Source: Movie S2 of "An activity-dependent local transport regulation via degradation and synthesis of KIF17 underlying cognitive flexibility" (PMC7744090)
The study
The authors use cultured mouse hippocampal neurons and mice to ask how neuronal activity affects the amount, production and movement of KIF17, a motor protein that carries cargo in dendrites.

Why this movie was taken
It tests a translation reporter. Neurons (21-24 days in vitro) carry Kaede-KIF17(-)3'UTR: the fluorescent protein Kaede joined to the KIF17 3' untranslated region, without the KIF17 coding region. Existing Kaede was first converted from green to red with a 405-nm laser, so green signal afterwards reports newly made Kaede. The movie is shown in greyscale, presumably the green channel. Left panel: no stimulation ("Basal"). Right panel: a different neuron after NMDA (50 µM, 5 min, then washed out). Six coloured circles per panel mark randomly chosen measurement areas; the colours are not fluorescence. Confocal imaging covers 68.1 min, with frames every 1.5-3.5 min, starting 1-3 min after stimulation ended. No clock is printed. Scale bar 20 µm.

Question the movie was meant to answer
Does the reporter signal change over time in each condition, and if so, where in the cell and when?

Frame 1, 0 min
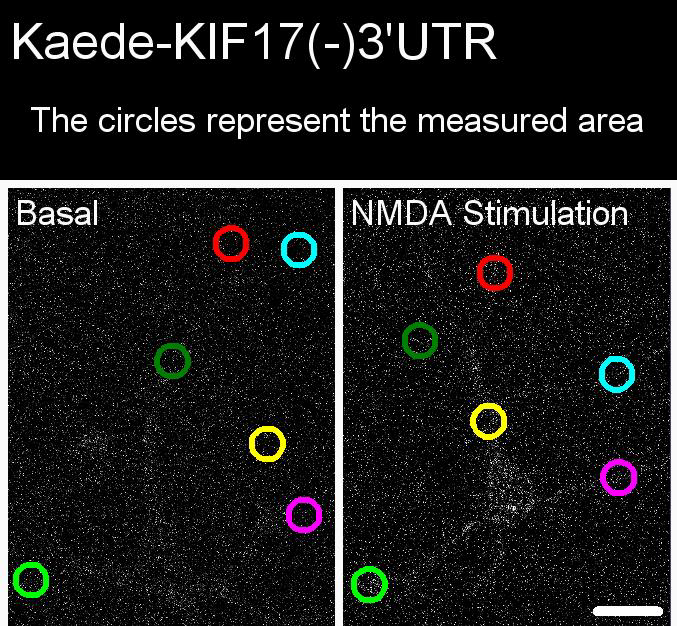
Each panel holds a mature hippocampal neuron making Kaede from an mRNA that carries the KIF17 3'UTR but no KIF17 coding sequence. The protein therefore has no motor to walk it along microtubules. While soluble it should spread by diffusion, but Kaede can also clump: it often formed aggregates in COS-7 cells (PMC2872819). The 3'UTR can still influence where its mRNA goes, how long it lasts and how often ribosomes translate it. In neurons generally, 3'UTRs can send mRNAs into dendrites, where synaptic calcium signals can adjust local translation. NMDA opens calcium-permeable receptors, so the experiment asks whether that signal, acting through this 3'UTR, raises output of new Kaede in the soma, the dendrites or both.

Photoconversion has left both cells with little unconverted Kaede. The basal neuron barely rises above detector noise, with only faint haze where cell body or processes may lie. The NMDA-treated neuron shows a dim soma and the beginnings of several dendrites. Two of its measured areas, on the ascending trunk near the soma and far out on a lower dendrite, already hold some signal; the other four are close to background. This signal may be Kaede that escaped conversion, or some made during the treatment, since imaging began minutes after washout; chromophore maturation would delay the appearance of the newest protein. Because these are different cells, their starting difference cannot be credited to NMDA; each must be judged against its own baseline.

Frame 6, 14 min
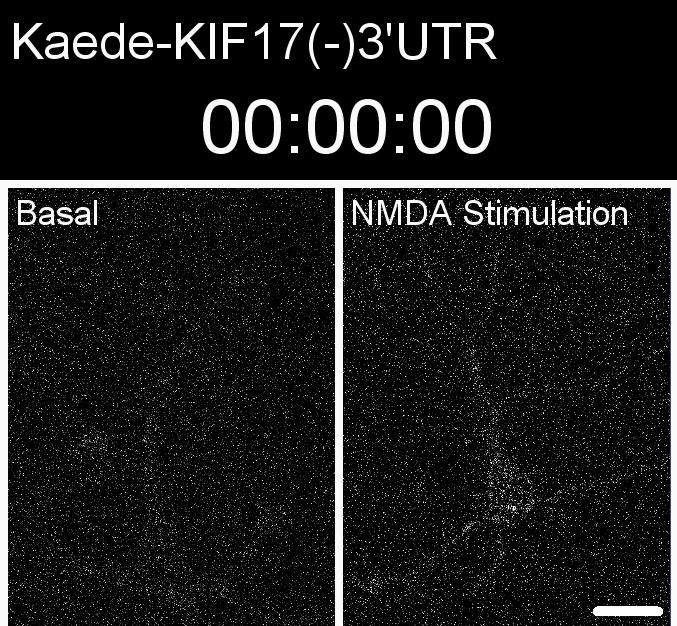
Neither neuron has had time to make new Kaede between these views: the frame's printed clock reads 00:00:00, so this is the start of the recording, not 14 minutes into it. The earlier view was evidently an introductory display of the same starting state, and its circles have now been removed.

The NMDA-treated neuron keeps the same dim soma, with the same small bright spot inside it, and the basal neuron still shows only diffuse haze. The slightly clearer processes therefore cannot be read as translation or as Kaede spreading outward.

This view does refine the baseline. The NMDA-treated neuron already has faint Kaede in a thick process rising from the soma and in thinner dendrites running to either side. Later dendritic signal must exceed this pre-existing level to suggest new synthesis, and even then, diffusion from the soma would remain an alternative to local translation.

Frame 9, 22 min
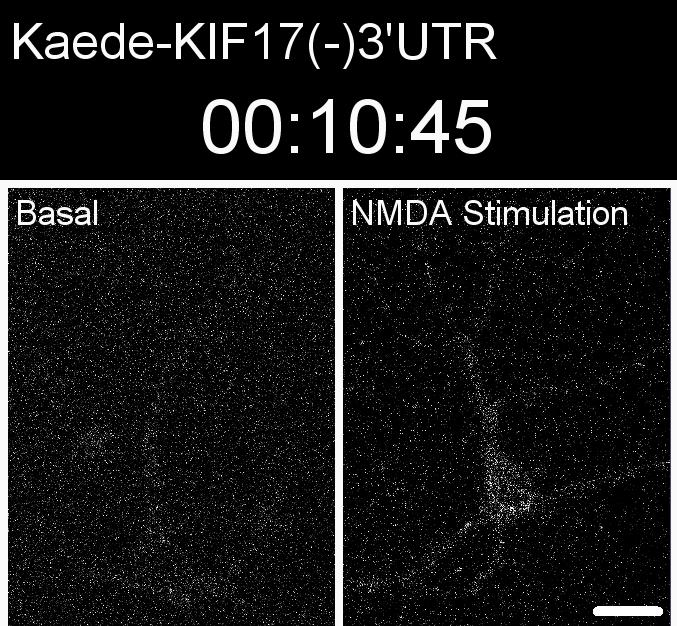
The NMDA-treated neuron is beginning to gain unconverted Kaede in its soma, as expected if new reporter is being made and becoming fluorescent. By the printed clock, 10 min 45 s have passed: the soma creeps up from the first interval and by 10:45 stands about half as bright again over background as at the start. The ascending trunk and the lower-left dendrite gain less, and the thicker right-hand dendrite does not measurably gain. The dendrites look more continuous chiefly because the surrounding background has roughly halved; its noise spikes became fewer but no dimmer, so the display was not rescaled.

The soma, where most ribosomes lie, is thus the only clear site of increase so far, and the weak dendritic change cannot identify a source. Freely diffusing Kaede could probably spread tens of micrometres in this time, so somatic supply and local translation both remain possible. Because chromophore maturation takes time, some of this signal may come from protein translated during or even before NMDA exposure.

The basal neuron shows only fluctuating haze, with no sustained gain, so any new Kaede there remains below what this imaging can resolve.

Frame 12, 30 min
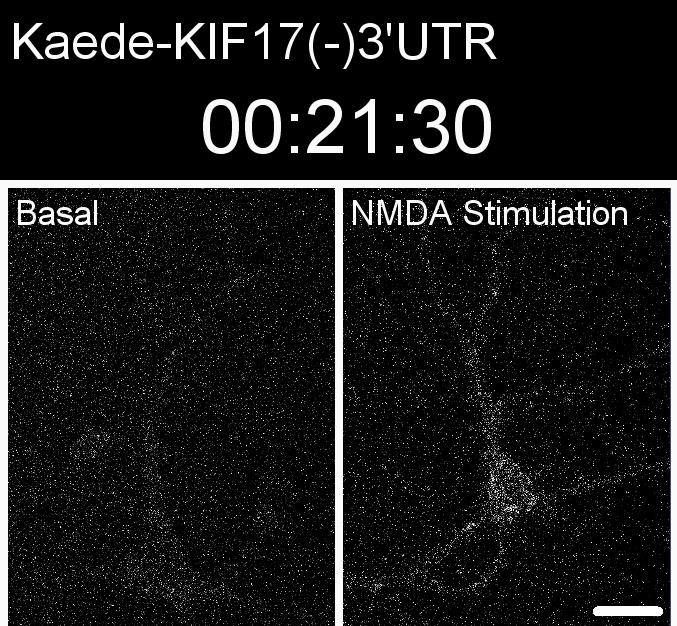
The NMDA-treated neuron keeps accumulating fluorescent Kaede, slowly and without a burst, as expected if ribosomes continue to translate the reporter after washout while earlier product matures. Between 10:45 and 21:30 its soma fills in modestly, and the ascending dendrite can now be followed past a fork about 50 µm away into its daughter branches, the clearer of which stands out only in the last view. The soma's centre looks dimmer than its rim, perhaps the nucleus: Kaede is a tetramer, probably too large to enter nuclear pores easily.

The branches do not brighten in isolated patches or ahead of the soma. Even a tetramer could probably diffuse this far in 20 minutes, so local dendritic synthesis is possible but not required.

The basal neuron now shows a faint, recurring process rising from a dim, broad base, with a separate rounded body beside it. This is slightly more structure than I credited earlier, but a slight rise cannot be separated from lower background noise.

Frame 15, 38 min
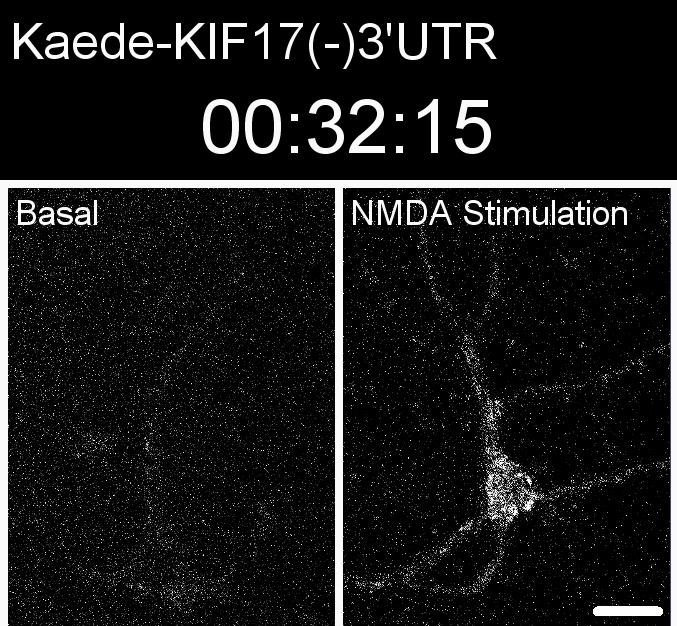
The NMDA-treated neuron is now in its fastest phase of Kaede accumulation. Its soma gains at every step, by roughly a quarter to a third each 3.5 min, and more than doubles over background between 21:30 and 32:15. This acceleration, 20-30 min after washout, would suit ribosomes translating the reporter faster while earlier copies mature. Background noise keeps the same brightness, so altered display contrast does not explain it, and sharper focus alone would not be expected to lift the whole soma this much.

Dendrites gain alongside the soma: the ascending trunk is denser, the looping lower dendrite brightens, and a thin side branch about 25 µm up the trunk is now nearly continuous. The fork's two daughters alternate in clarity, suggesting focus or noise rather than separate bursts of synthesis. Somatic supply and local translation remain unresolved.

The signal is also becoming granular: bright patches multiply at the soma's rim, and small spots appear along the dendrites. These may be Kaede-rich cytoplasm between organelles or aggregates; they do not locate translation. The dim centre I tentatively called the nucleus has not persisted clearly.

The basal neuron shows no sustained gain, and its rounded neighbour only flickers around its earlier level, so reporter output remains below detection there.

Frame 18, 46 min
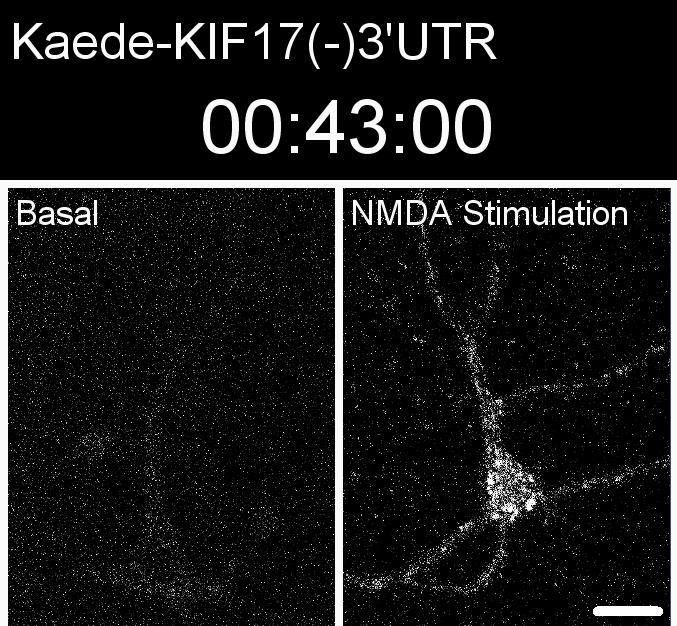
The NMDA-treated neuron continues to accumulate reporter, more slowly than before, in both smooth and punctate form. Its soma gains about a sixth, and the smooth signal between grains rises by about a fifth. A few bright spots at the rim by 32:15 become a broken ring by 39:25, then brighter, more numerous grains along the lower soma by 43:00.

The dendrites gain proportionally more, by about a quarter, in the ascending trunk, the lower-left dendrite and the loop, with no bright front moving outward. Spots along them multiply from about 15 to 24, and most of those seen in one view reappear in place in the next, so they are not random noise. The puncta are probably new Kaede gathering in aggregates, as it often does in COS-7 cells (PMC2872819), or in lysosomes. In this study's companion dendrite movies, blocking protein synthesis with anisomycin leaves only rare spots, which makes autofluorescent lipofuscin an unlikely source for most. The somatic arrangement would suit organelles around a nucleus, though the centre is not dark. Production may be continuing, but its site remains unresolved.

The basal neuron shows no clear sustained rise, and its rounded neighbour stays at its usual level.

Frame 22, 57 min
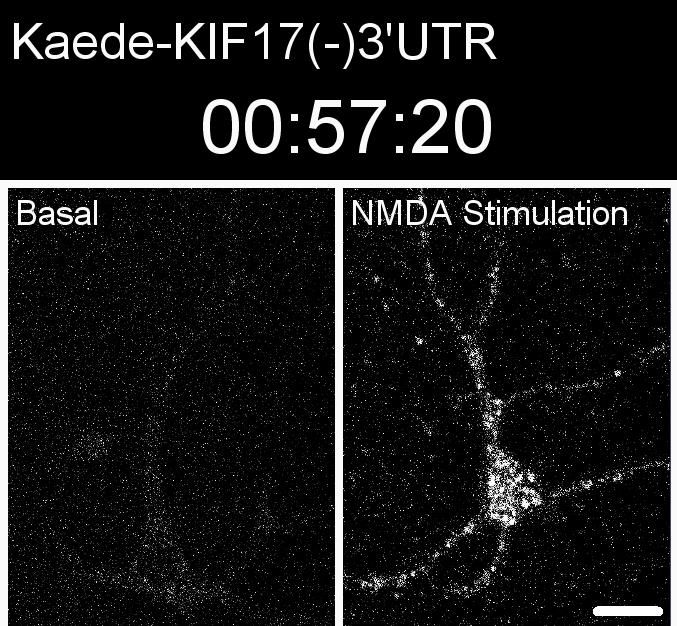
The NMDA-treated neuron now holds more of its signal in puncta, with little further rise in its smooth Kaede. The somatic grains sharpen around darker gaps, and the dendritic beads that were already forming increase by about half between 43:00 and 57:20, in the ascending trunk as well as the lower-left and right-hand dendrites. One on the upper right dendrite brightens steadily and stays put. The trunk and the lower dendrites still gain roughly a fifth in total signal, mostly as these beads, while the daughters and the thin right-hand dendrite gain little. The lower looping dendrite looks patchier.

Soluble Kaede made at a local hotspot should spread away within seconds to minutes, so lasting puncta imply confinement, probably in aggregates or lysosomes. They show where Kaede is trapped; an aggregate could lie near where it was made, but this view cannot tell. Small spots outside the visible dendrites brighten over the same period. They may be Kaede in processes too thin or out of focus to trace, or sharper focus on autofluorescent debris. The shafts do not swell between beads, which argues against gross excitotoxic beading.

The basal neuron's triangular soma and curved ascending dendrite are slightly easier to trace as background noise falls; any gain in reporter remains marginal.

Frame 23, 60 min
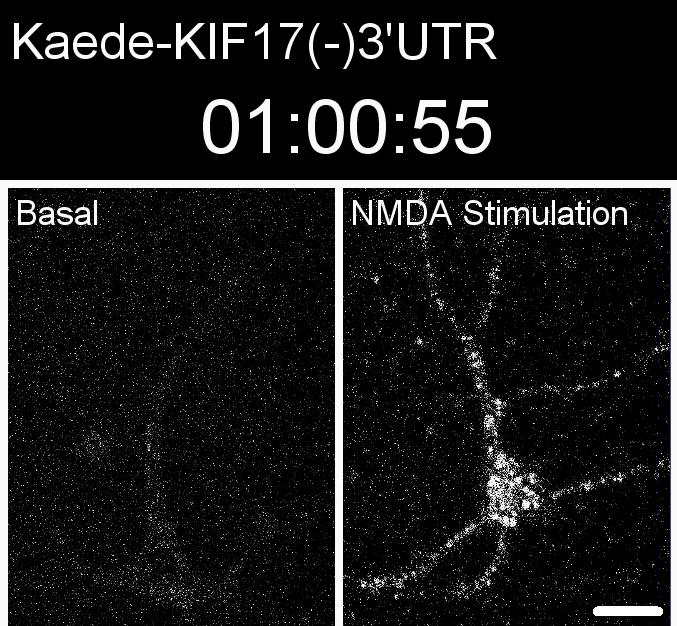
The NMDA-treated neuron has nearly reached a plateau in most of its compartments: over these 3.5 minutes the soma, ascending trunk and daughters do not clearly gain Kaede. Part of the soma has reached the display's ceiling, so a small rise there could be hidden, but the dimmer daughters are far from that limit and are level too. The lower-left dendrite and the loop edge up by about a tenth, barely beyond noise, so accumulation may be finishing later there. New synthesis may have slowed, or it may be adding too little per interval to exceed the noise; a level signal alone cannot show that translation has stopped.

The puncta are mostly holding their places: about 70% of the dendritic ones recur within roughly 1 µm, against about 20% expected by chance, and the bead on the upper right dendrite is among them. The lower part of the ascending trunk looks more granular while the lower-left dendrite near the soma looks smoother. Organelles carrying Kaede could move this far along microtubules, but a small focus shift explains opposite changes in neighbouring dendrites more simply.

The basal neuron shows part of its ascending dendrite a little better and other parts worse, with no sustained gain.

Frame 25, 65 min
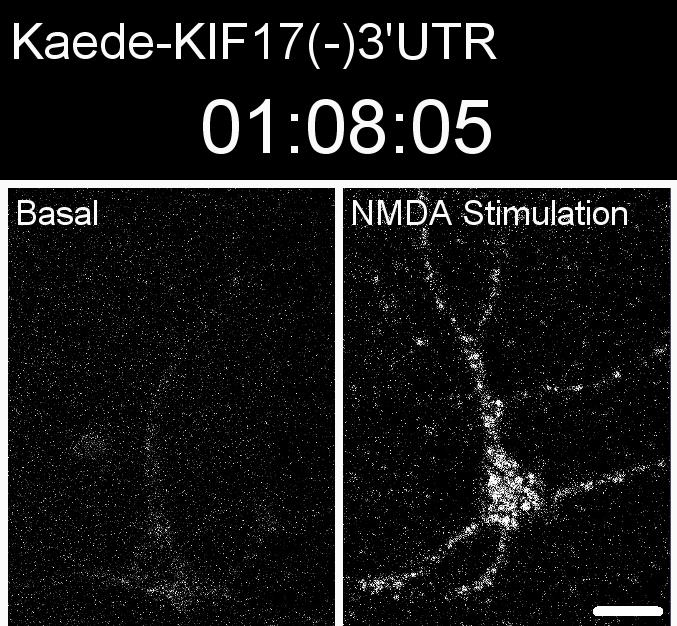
The NMDA-treated neuron ends the recording with its reporter near a plateau: between 60:55 and 68:05 its signal does not clearly rise in the soma, ascending trunk or daughters, and rises at most slightly in the lower dendrites. Synthesis may have slowed, or new protein may be roughly balanced by bleaching and turnover; part of the soma is also at the display's ceiling. The somatic puncta and the bead on the upper right dendrite persist. The thin dendrite carrying that bead breaks into patches without losing total signal.

Over the whole hour, this cell gained Kaede well above its own baseline, about fourfold or more in soma and trunk. Half of the soma's gain fell between 21:30 and 32:15. The trunk followed within minutes, whereas the far lower-left dendrite reached half its rise only at about 43 min. That fits continued translation after washout, with either outward supply or later local synthesis in the lower dendrites; this movie alone cannot separate them or assign the effect to the KIF17 3'UTR. In the study's companion dendrite movies, anisomycin prevents most of the rise but actinomycin D does not, which supports translation of existing mRNA.

The basal neuron fades at 64:30, then shows its soma and a thin process from its base more sharply, probably through focus. It therefore contains some reporter. Over the hour its soma may gain slightly, by less than a tenth of the stimulated soma's rise, and its ascending dendrite shows little or no gain.

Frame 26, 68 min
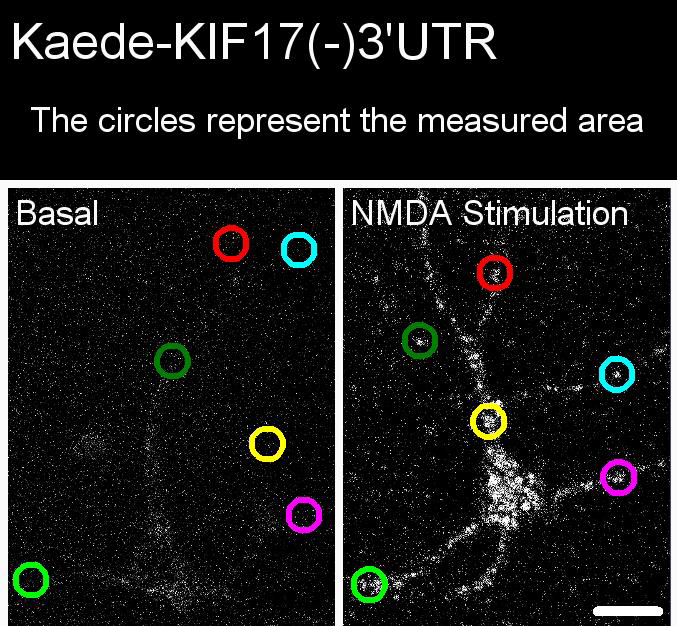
Neither neuron has changed: this is the 68:05 view again with the measurement areas restored, so no further synthesis or spread of Kaede can be read from it.

The circles do show what the measurements can test. In the NMDA-treated neuron, five lie on dendrites, from the ascending trunk about 20 µm from the soma's centre to a daughter branch about 60 µm away, and none covers the soma. All six hold more signal over background than at the start, so they can establish that dendrites gain reporter, but not whether dendrites do so before the soma. One encloses the bead on the upper right dendrite, so confined Kaede weighs heavily there. The sixth encloses a spot beside the trunk with no visible link to it, perhaps an out-of-focus process or another cell's; it brightened along with the dendritic puncta.

In the basal neuron, one circle clearly encloses the ascending dendrite. The others cover no process that can be traced confidently here, although two hold faint patches when the whole recording is pooled. They may still lie on dendrites located in the converted-Kaede channel: in the companion movies of this reporter, similar circles sit on outlined dendrites that are nearly dark. Otherwise a flat reading could partly reflect empty background.

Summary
Each neuron translates Kaede from an mRNA carrying the KIF17 3'UTR. Because photoconversion removes most of the earlier green signal, new green fluorescence reports synthesis, delayed by chromophore maturation. Without the motor, soluble Kaede should spread by diffusion, but it also clumps, so its location need not mark where ribosomes made it.

The NMDA-treated neuron starts with a dim soma and traces of dendrites. Its soma rises slowly to 21:30, more than doubles by 32:15, then gains more slowly and levels off by about 54 min, some fourfold above its start. The ascending trunk follows within minutes and the far lower-left dendrite about 15 min later; no visible front moves outward. From about 25 min the signal also becomes punctate. Dendritic puncta multiply until about 57 min and mostly stay in place, while smooth dendritic Kaede changes little after about 47 min.

The basal neuron stays near background. Its ascending dendrite shows little or no gain, and its soma at most a small one, less than a tenth of the stimulated soma's.

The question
In the NMDA-treated neuron, reporter rises in soma and dendrites, as comparing 0, 21:30, 32:15 and 57:20 shows. Half of the soma's gain falls between 21:30 and 32:15; the lower dendrites keep gaining until about 60 min. Background noise keeps the same brightness throughout, so display rescaling does not explain the rise. The basal neuron shows no comparable rise, although one circle clearly lies on its dendrite and most others cover no traceable process.

Where translation occurs remains unresolved in this movie. The soma reaches half its rise first, but part of it hits the display's ceiling, which biases its timing early. One cell per condition, unequal starting signal and no control 3'UTR prevent firm attribution to NMDA or this 3'UTR. In the study's companion movies, anisomycin prevents most of the dendritic rise, actinomycin D does not, and isolated dendrites also gain reporter. Those support translation in dendrites from existing mRNA.

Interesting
1. The stimulated neuron gains persistent puncta, in the soma from one or a few to about 20 and along the dendrites to more than 30. They are probably Kaede in aggregates or lysosomes: Kaede often aggregated in COS-7 cells (PMC2872819), and only rare puncta appear under anisomycin in the companion movie. I am confident that they appear, less sure of what holds them. Lysosomal markers and a monomeric reporter would distinguish these.

2. Reporter levels off in the soma, trunk and daughters by about 54 min, but later in the lower dendrites. Translation may slow as NMDA signalling fades, or bleaching and turnover may balance synthesis; the late lower dendrites could be supplied from the soma or start later themselves. Confidence is moderate for the plateau, low for its cause. Puromycin pulses at different times, a late translation block, a bleaching control and unsaturated imaging would test this.

3. The thin dendrite on the right, nearly continuous at 43:00, is patchy by 68:05, yet its total signal ends where it was. Kaede gathering into puncta would fit, as would focus drift; early NMDA-induced injury is possible. Confidence is low. Z-stacks with a membrane marker, calcium imaging and later viability checks would separate these.

